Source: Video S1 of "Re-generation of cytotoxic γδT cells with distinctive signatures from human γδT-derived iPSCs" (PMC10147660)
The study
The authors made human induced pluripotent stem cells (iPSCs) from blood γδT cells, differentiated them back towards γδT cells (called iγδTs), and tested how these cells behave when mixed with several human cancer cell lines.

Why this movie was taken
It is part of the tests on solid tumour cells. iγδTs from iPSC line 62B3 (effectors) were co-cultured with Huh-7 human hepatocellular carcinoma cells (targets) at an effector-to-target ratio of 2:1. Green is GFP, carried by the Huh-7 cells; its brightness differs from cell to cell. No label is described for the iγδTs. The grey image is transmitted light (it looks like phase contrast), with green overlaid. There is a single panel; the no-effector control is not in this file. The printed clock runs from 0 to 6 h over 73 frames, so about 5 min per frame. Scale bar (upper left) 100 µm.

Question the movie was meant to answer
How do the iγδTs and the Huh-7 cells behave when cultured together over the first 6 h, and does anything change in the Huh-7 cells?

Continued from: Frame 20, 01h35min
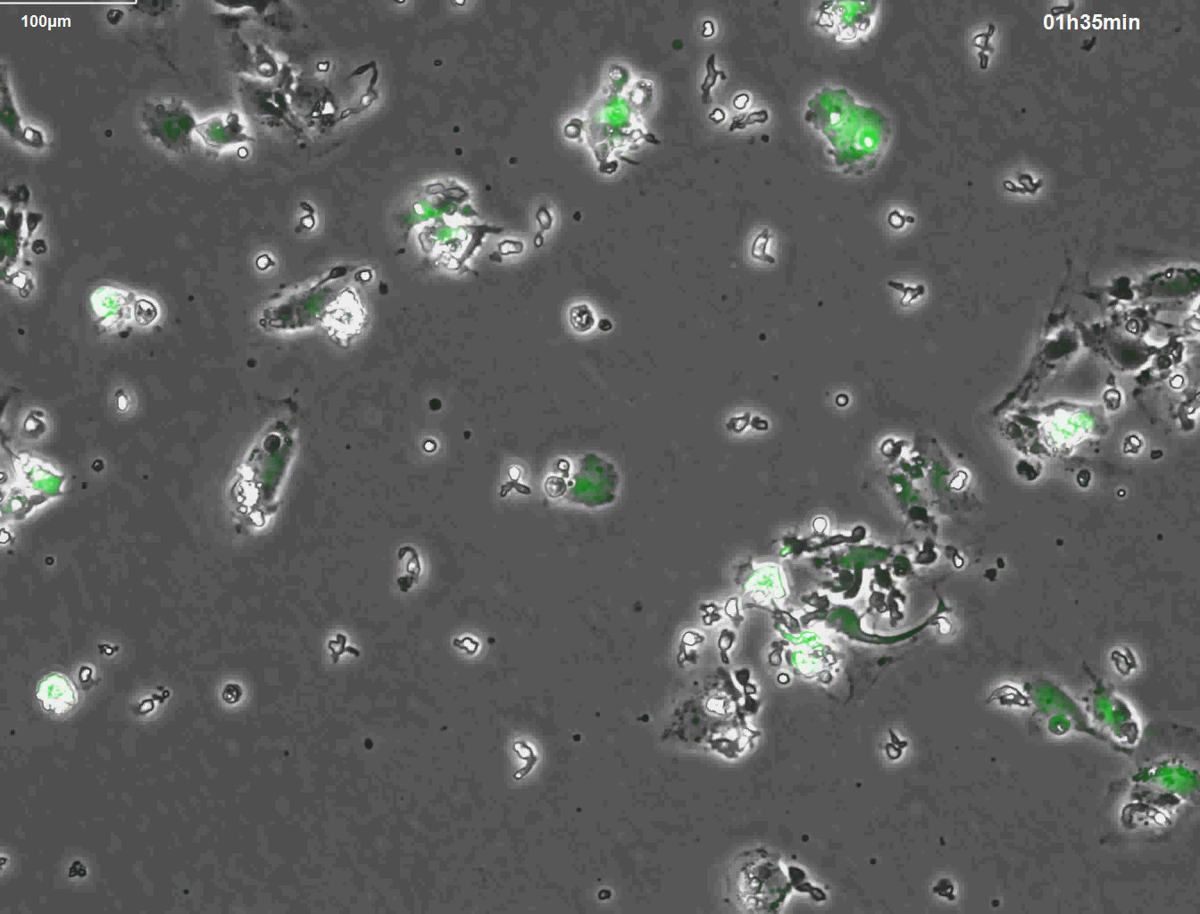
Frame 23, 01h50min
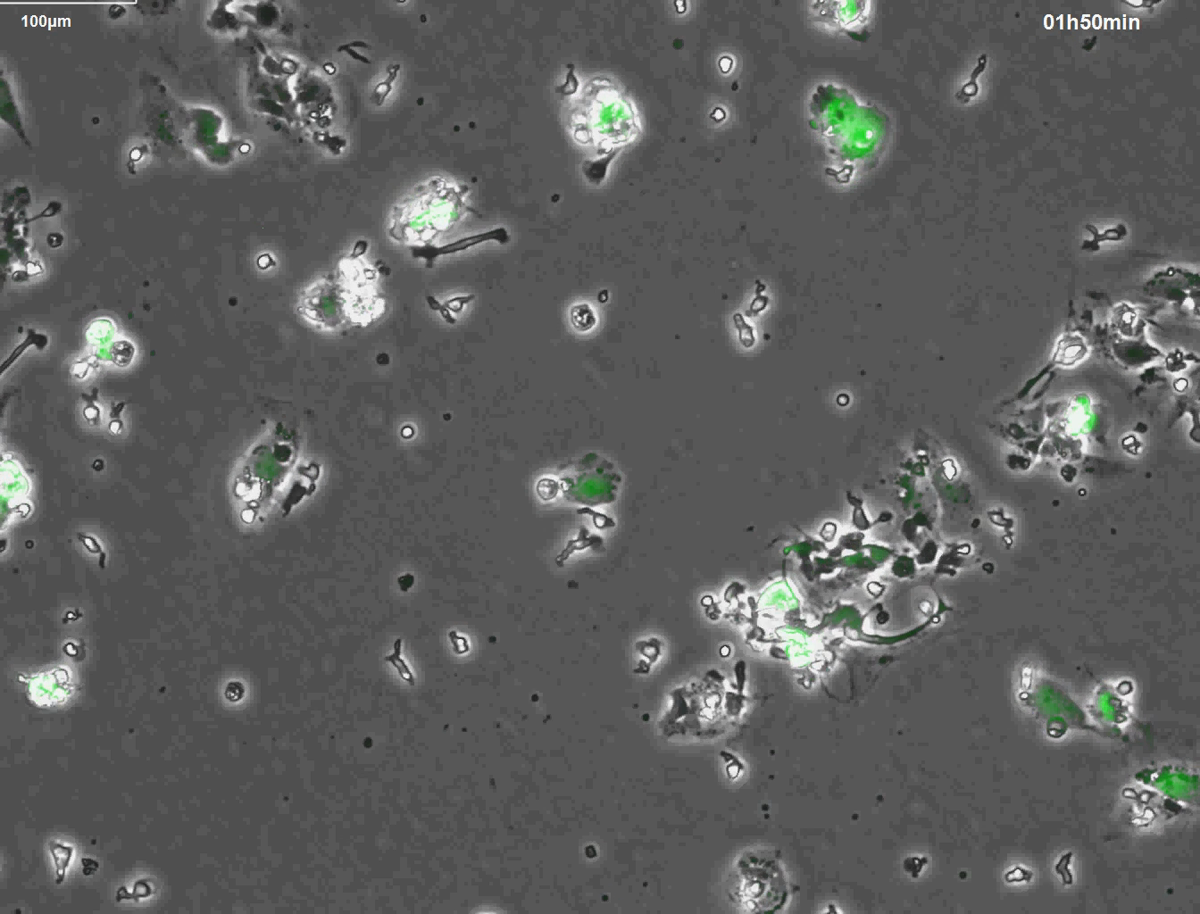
Tumour-cell contraction now reaches cells that had held out under sustained iγδT contact. Both upper-central Huh-7 clusters tighten into phase-bright, knobbly masses by 01h45min. A stretched iγδT projects from each, and the upper one's projection has gone by 01h50min, so these lymphocytes probably keep moving around and possibly off their targets. In the left-central group, the dim cell beside the crumpled ball shortens from a spindle to a small oval. The right-hand group's long outer margin gives way between 01h45min and 01h50min, leaving a phase-bright body with a tail, consistent with abrupt adhesion failure.

The two daughter cells finish separating and flatten despite a visiting iγδT, so brief contact is not immediately harmful. A thin, clear bubble appears beside the curved cell at 01h50min; a swelling membrane bleb is possible, but one frame cannot settle it. The lower-right pair narrows slightly, while the upper-right cell stays spread although an iγδT now touches it. Collapsed bodies still retain GFP.

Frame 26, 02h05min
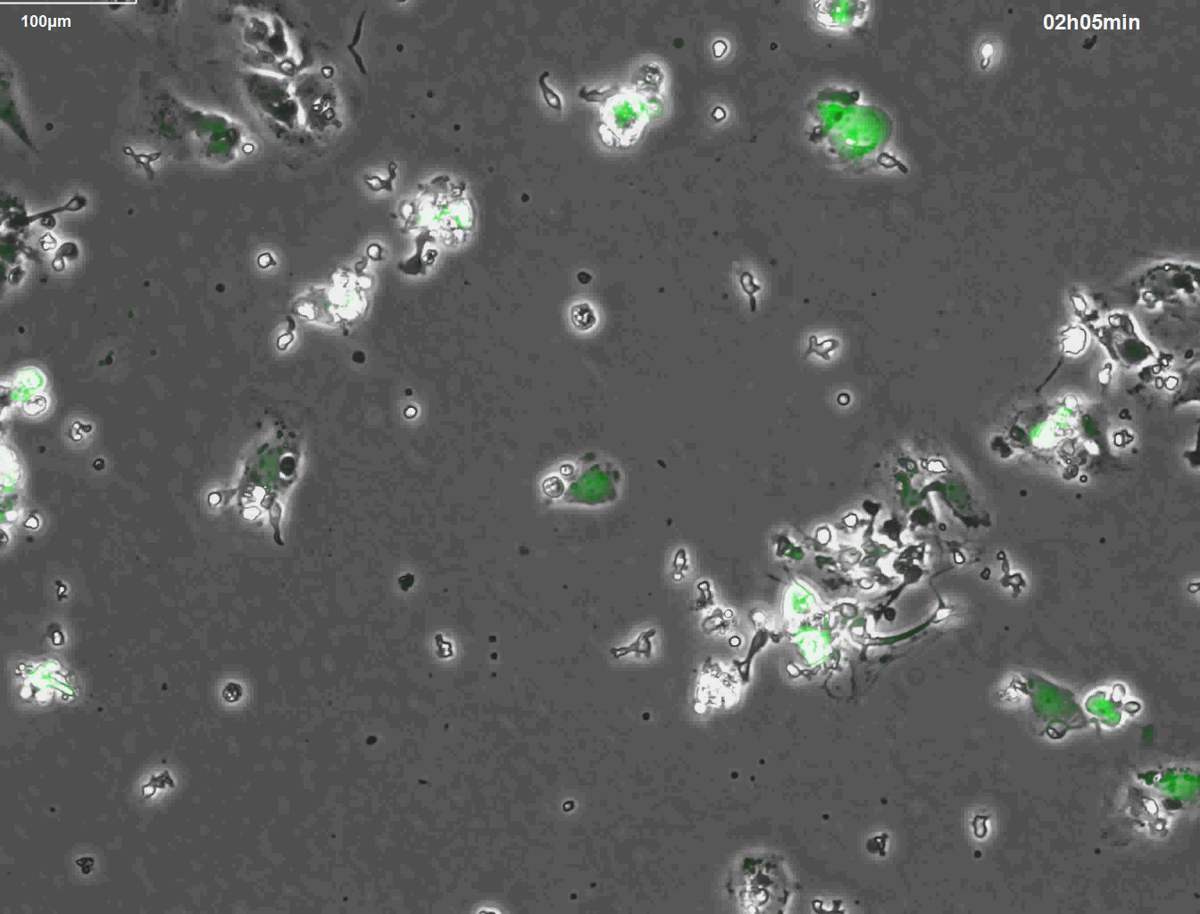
Injury is now reaching tumour cells that had looked recovered or resistant, while one earlier casualty loses its anchorage. The island's dim lower Huh-7 cell, which had partly re-flattened near 1 h, draws in again and is a crumpled, phase-bright ball by 02h05min, so any repair was only temporary. A stretched iγδT spans the gap between it and the island; further hits are probable. The right member of the lower-right pair also rounds up by 02h00min, with iγδTs or blebs around it, while its partner stays spread.

The lone left remnant breaks free and travels about 90 µm from its place at 01h45min, reaching the collapsed mass at the left edge by 02h05min. A polarised iγδT is attached on its leading side, so the lymphocyte may be towing it, although drift is possible. It leaves GFP-positive specks behind, probably torn adhesion remnants, while the body keeps its GFP and its vesicle-filled companion. The phase-bright body in the right-hand group becomes a smooth sphere held by a thin tether.

Below the left-central pair, the lower lobes now include polarised cells crawling outward, favouring iγδTs over blebs. The curved cell's bubble is gone and its body has drawn toward the island, leaving a thin strand. The daughters and the upper-right cell stay spread.

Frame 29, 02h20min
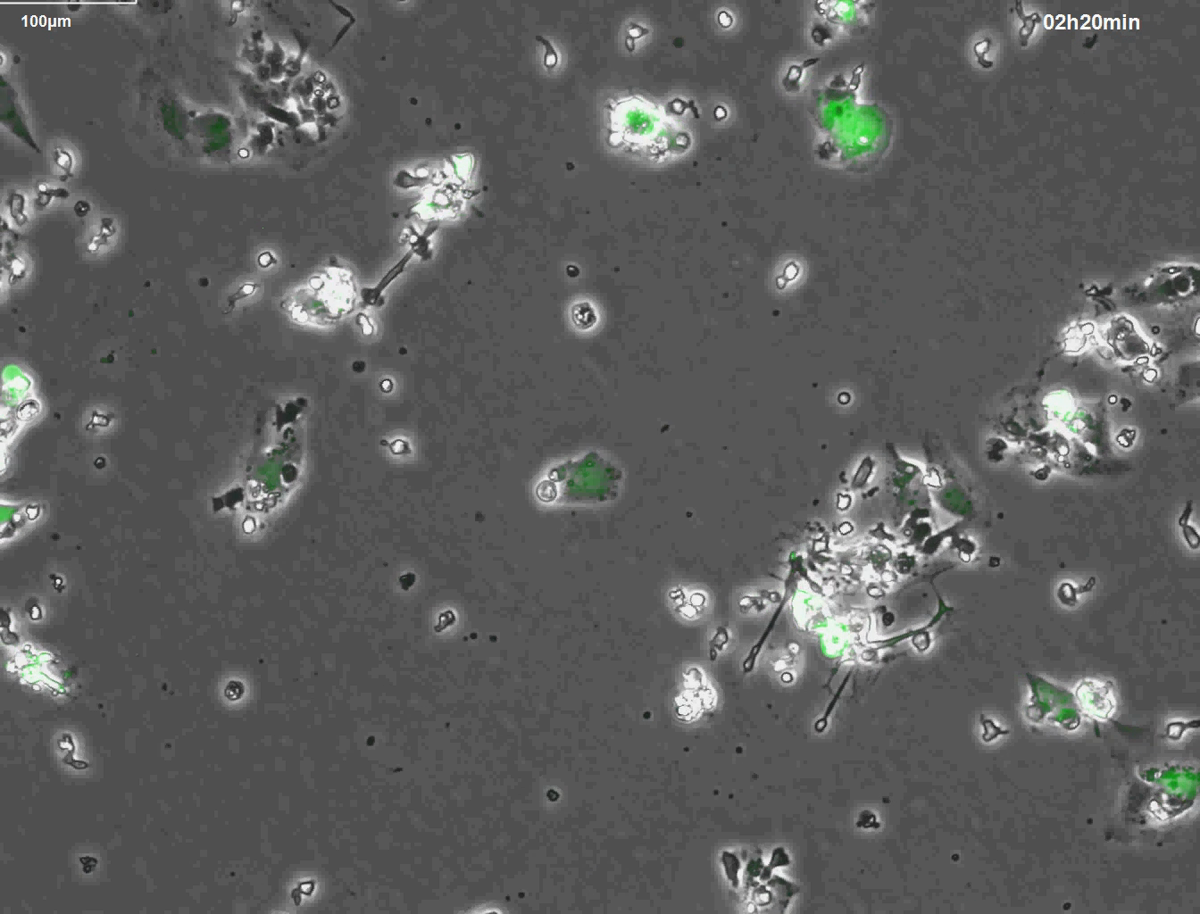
The iγδTs now behave like cells trying to leave or switch targets while still holding on. Two long, thin iγδTs, each with a bulbous end, stretch outward from the island between 02h10min and 02h20min, probably because their rears stay anchored as they crawl. Another, anchored at the collapsed upper-central mass, reaches across the gap toward the collapsed left-central group from about 02h15min. This could let one effector engage targets in series, but no killing transfer is shown.

Injury advances beneath them. The right member of the lower-right pair becomes a knobbly, phase-bright ball, and little GFP remains visible in it; leakage is possible, though phase glare could hide the protein. In the right-hand group, the body that contracted at 01h05min stands up as a smooth, phase-bright, GFP-filled dome over flatter neighbours. At the left edge, the newly arrived remnant starts to extrude a smooth, GFP-filled sphere between 02h15min and 02h20min, probably a large bleb where membrane has parted from its cortex. The island's dim lower ball becomes lobed.

Many iγδTs crowd the flat cells beside the daughters, yet both daughters stay spread. The upper-right cell and the isolated central cell, with a small round cell at its edge, also persist.

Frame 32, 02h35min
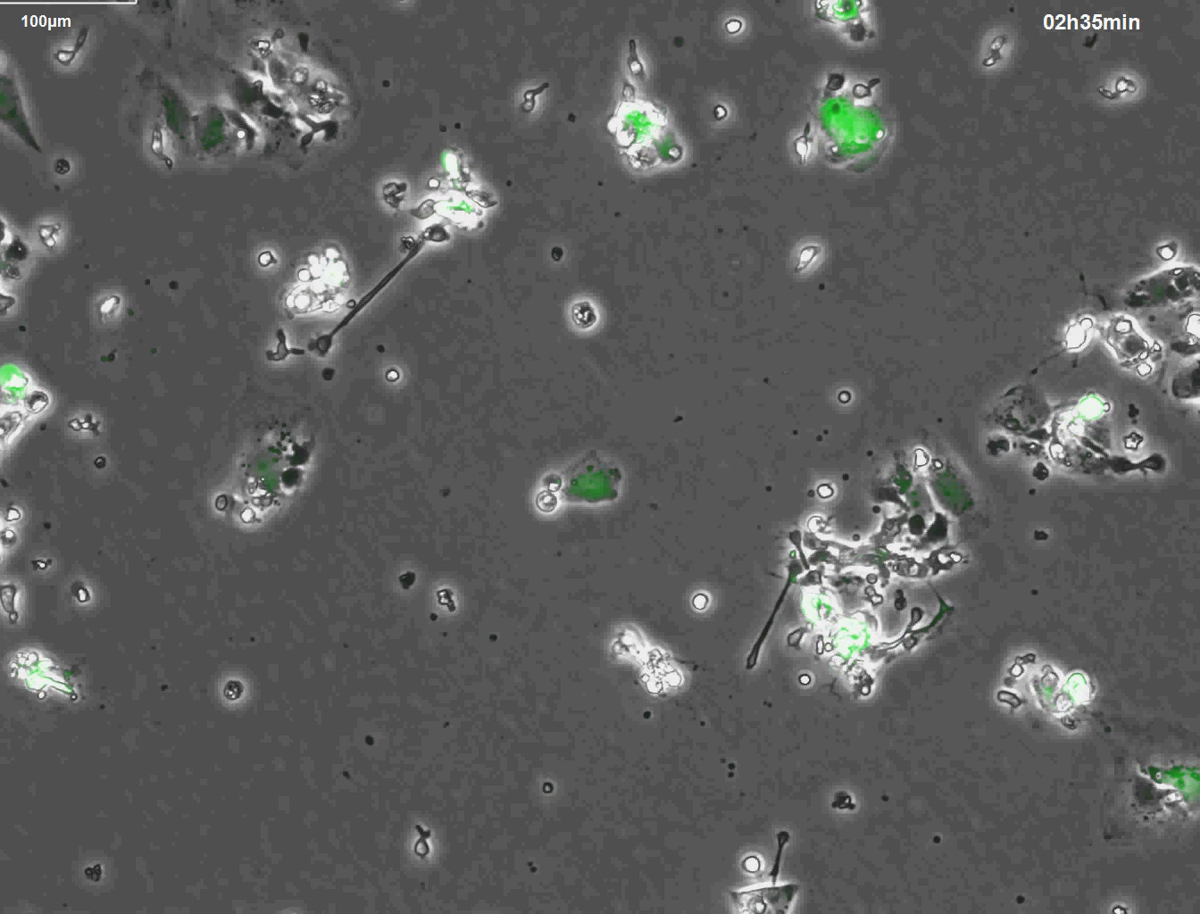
Resistance is still breaking down cell by cell. In the lower-right pair, the remaining spread Huh-7 cell draws in its angular body from 02h25min and is a small lobed mass by 02h35min, with several iγδTs around it and little GFP visible. Its collapsed partner now shows GFP again, so glare, not leakage, probably explains the weak signal I noted earlier. In the right-hand group, the GFP-filled body that had already contracted rounds into a compact ball and shifts over its flat neighbours, which remain beneath it; this is a poorly anchored casualty moving, not a fresh collapse.

The left-central mass breaks up into grape-like lobes, consistent with advanced apoptotic blebbing, and little GFP is evident in it. The iγδT beside it stretches to about 110 µm, its front passing this target while its rear holds at the upper-central mass, so it looks more like strained detachment than serial killing. The island's lower projection retracts. The GFP-filled sphere on the left-edge remnant persists.

The daughters, upper-right cell and isolated central cell remain spread.

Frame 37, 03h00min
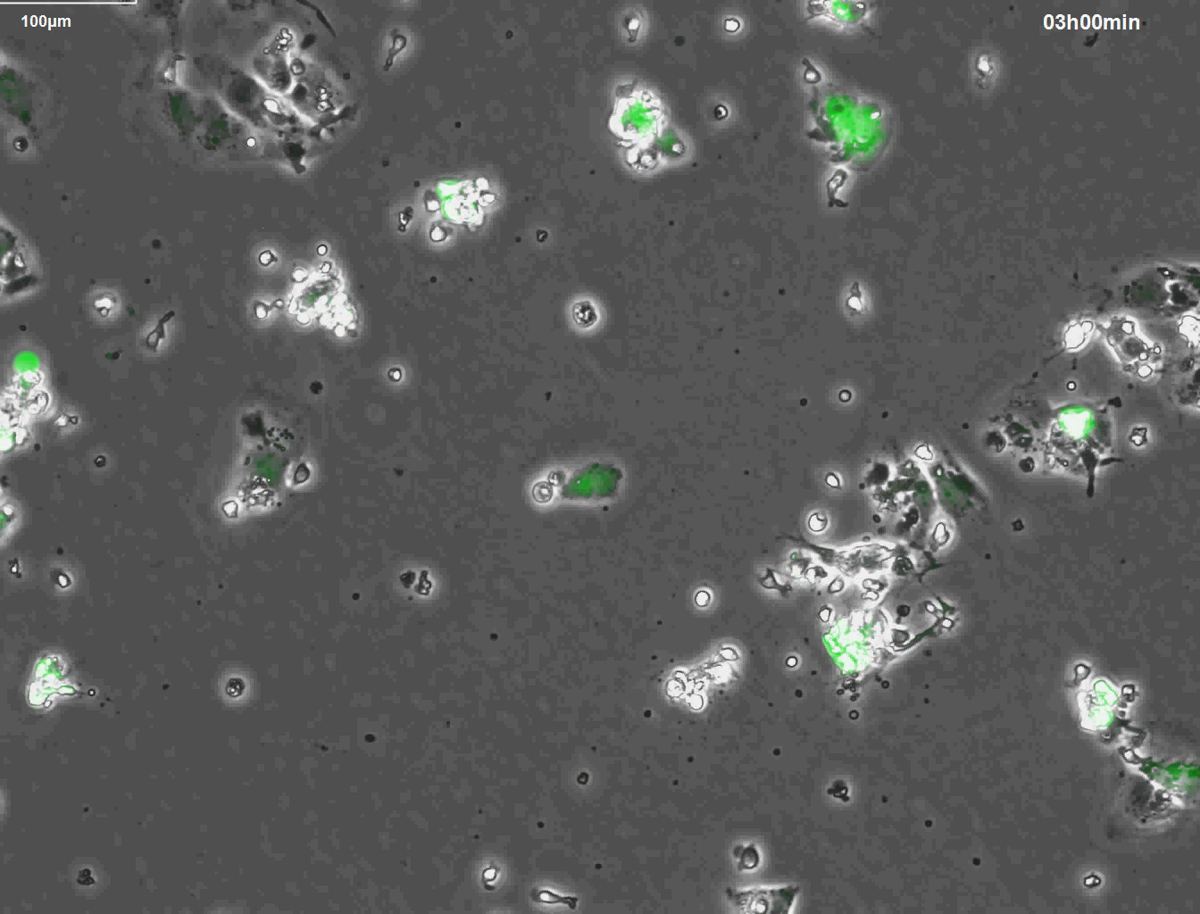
The stretched iγδT breaks free of its tether, showing that the rear was the part holding it back. It still spans the gap between the upper-central and left-central masses at 02h45min, now about 130 µm long. By 02h50min the rear has let go, and a shorter, beaded cell lies nearer a spread, dimly GFP-positive Huh-7 cell that has not collapsed. Rear adhesion probably failed under tension, freeing the lymphocyte for another encounter; no killing by it is visible.

The injured targets progress from contraction to fragmented, detached bodies. The upper-central mass also becomes grape-like, although some lobes could be iγδTs. The left-central one shows faint GFP again, so its apparent loss at 02h35min was probably masking, not leakage. In the island, the two collapsed GFP-bright cells, still separate at 02h35min, are pressed into one lobed mass by 03h00min. At the left edge, the smooth GFP-filled sphere on the remnant that had travelled there swells to about 18 µm, a large bleb whose membrane still holds protein. The island's dim lower ball shifts tens of micrometres toward the island; an iγδT bridging them at 02h55min may have pulled it, but drift is possible.

The daughters and upper-right cell stay spread; the isolated central cell narrows slightly.

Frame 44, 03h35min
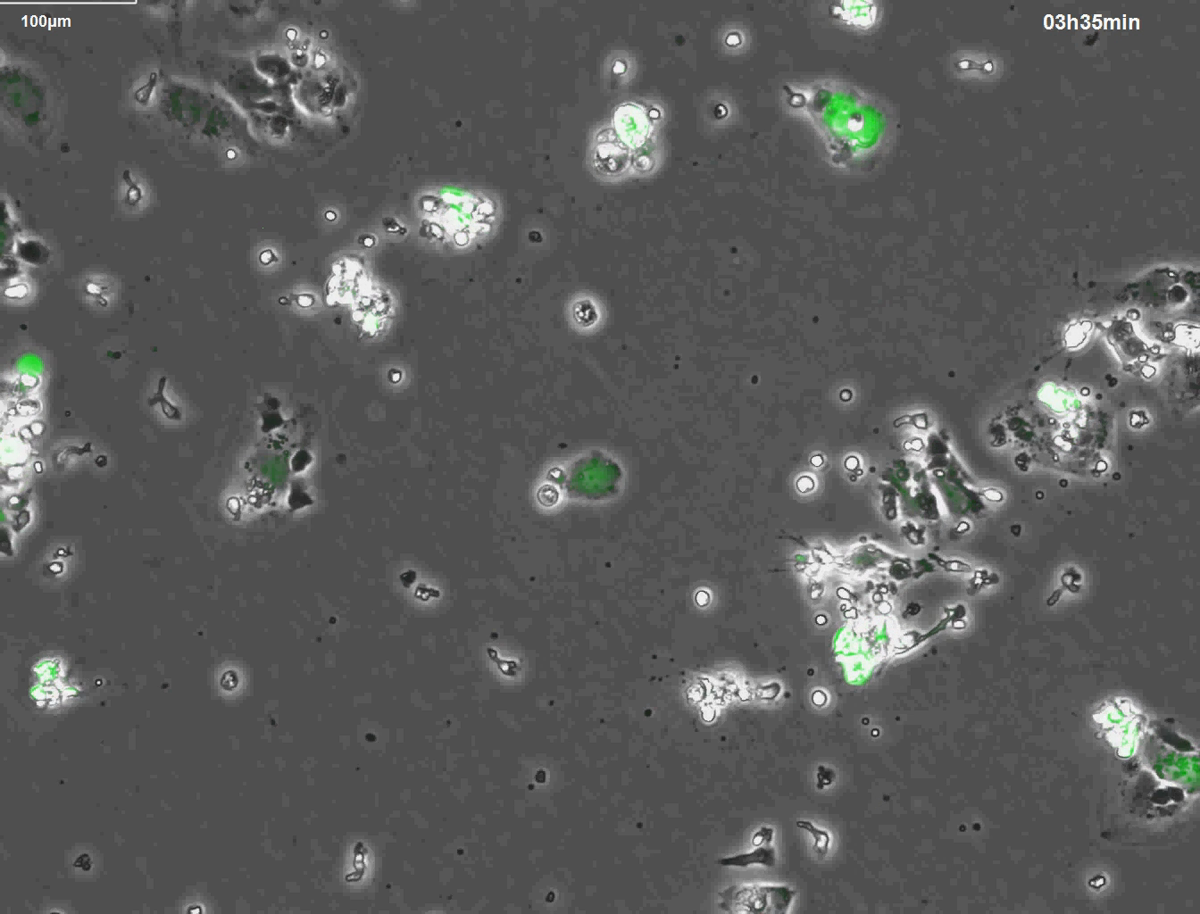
The killing front has slowed: over these 35 min no spread Huh-7 cell clearly collapses, while cells already hit keep breaking up and losing their hold on the dish. Fewer free hunters remain, too: the separate, small iγδTs between the targets now number well under half of those at 15-35 min, since many sit on targets and others have probably left the field or died. The island's merged bright cells stay a lobed, GFP-positive mass, and the contracted GFP-filled body in the right-hand group shifts off its flat surroundings by 03h35min. The left-central mass moves about 30 µm toward its upper-central neighbour, probably because few adhesions remain and attached iγδTs tug on it.

In the topmost mass, a clear, vesicle-filled sphere without visible GFP now lies beside the GFP-bright body. It may be a swollen, leaky apoptotic remnant, but a cluster of iγδTs is possible. The GFP sphere at the left edge reaches about 19 µm and then stops growing, so its membrane is still largely sealed.

The island's long right-hand strand, with faint GFP, is the remaining arm of the curved cell, still anchored at its tip after the body drew in. The daughters, the upper-right cell and the isolated central cell still resist despite contact.

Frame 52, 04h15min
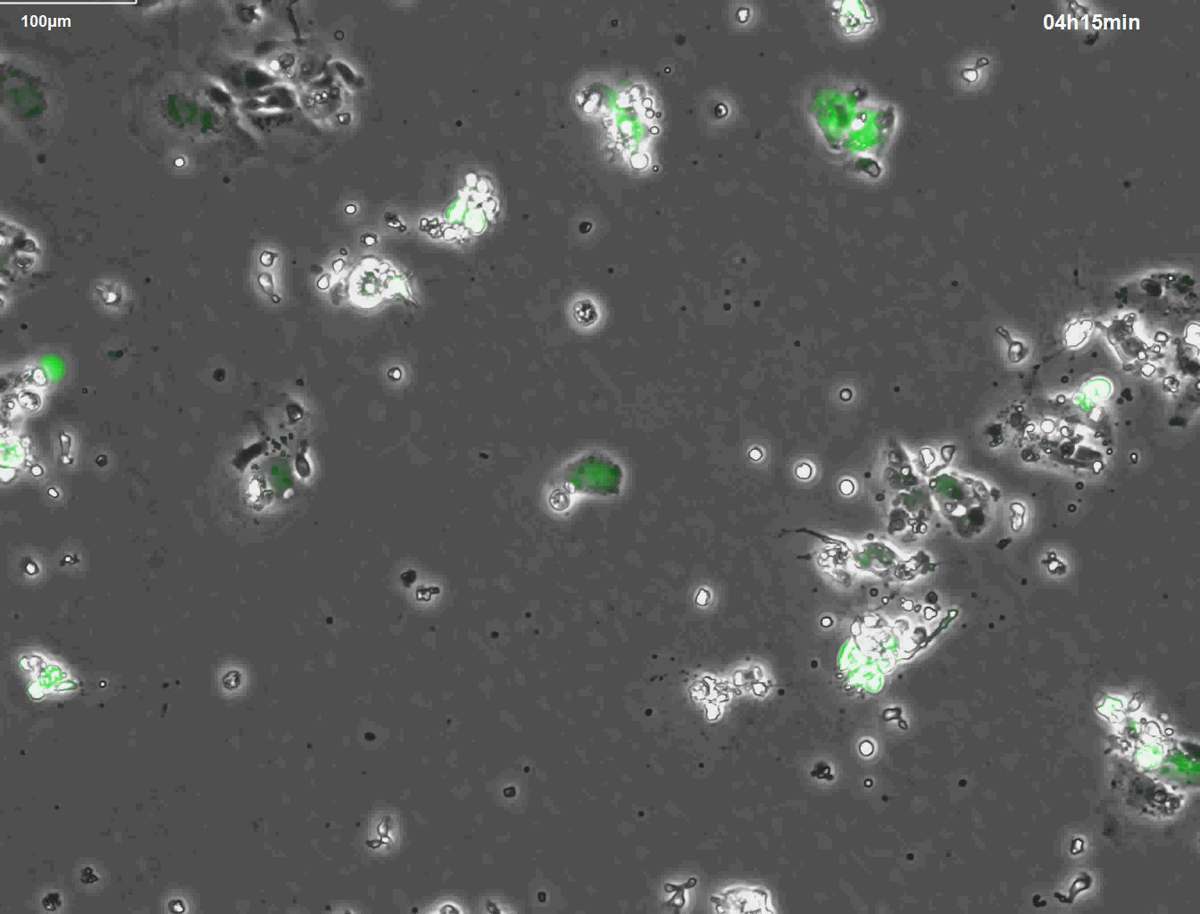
The killing has slowed but not stopped. A flat Huh-7 cell at the bottom edge, with a dark, stretched iγδT against it at 03h40min, pulls in and turns bright-edged by 03h50min, then stays compact. This is probably another contraction after a lethal hit, though part of the cell lies out of view.

Cells hit earlier are now remodelling into swollen, loosely held bodies. In the right-hand group, the contracted GFP-filled cell becomes a smooth sphere by about 04h00min, and the left-central mass forms a large, clear, ring-like swelling by 04h10min. Cortex detachment or failing volume control could cause this. GFP persists in the sphere and in the one at the left edge, so neither has grossly leaked.

The two dim cells above the island shorten, re-lengthen and shorten again under crowding iγδTs, so they are strained but not clearly lost. The daughters, the isolated central cell and the upper-right cell persist; the last is now cleft into two GFP-positive lobes without prior rounding, so iγδT indentation is likelier than division.

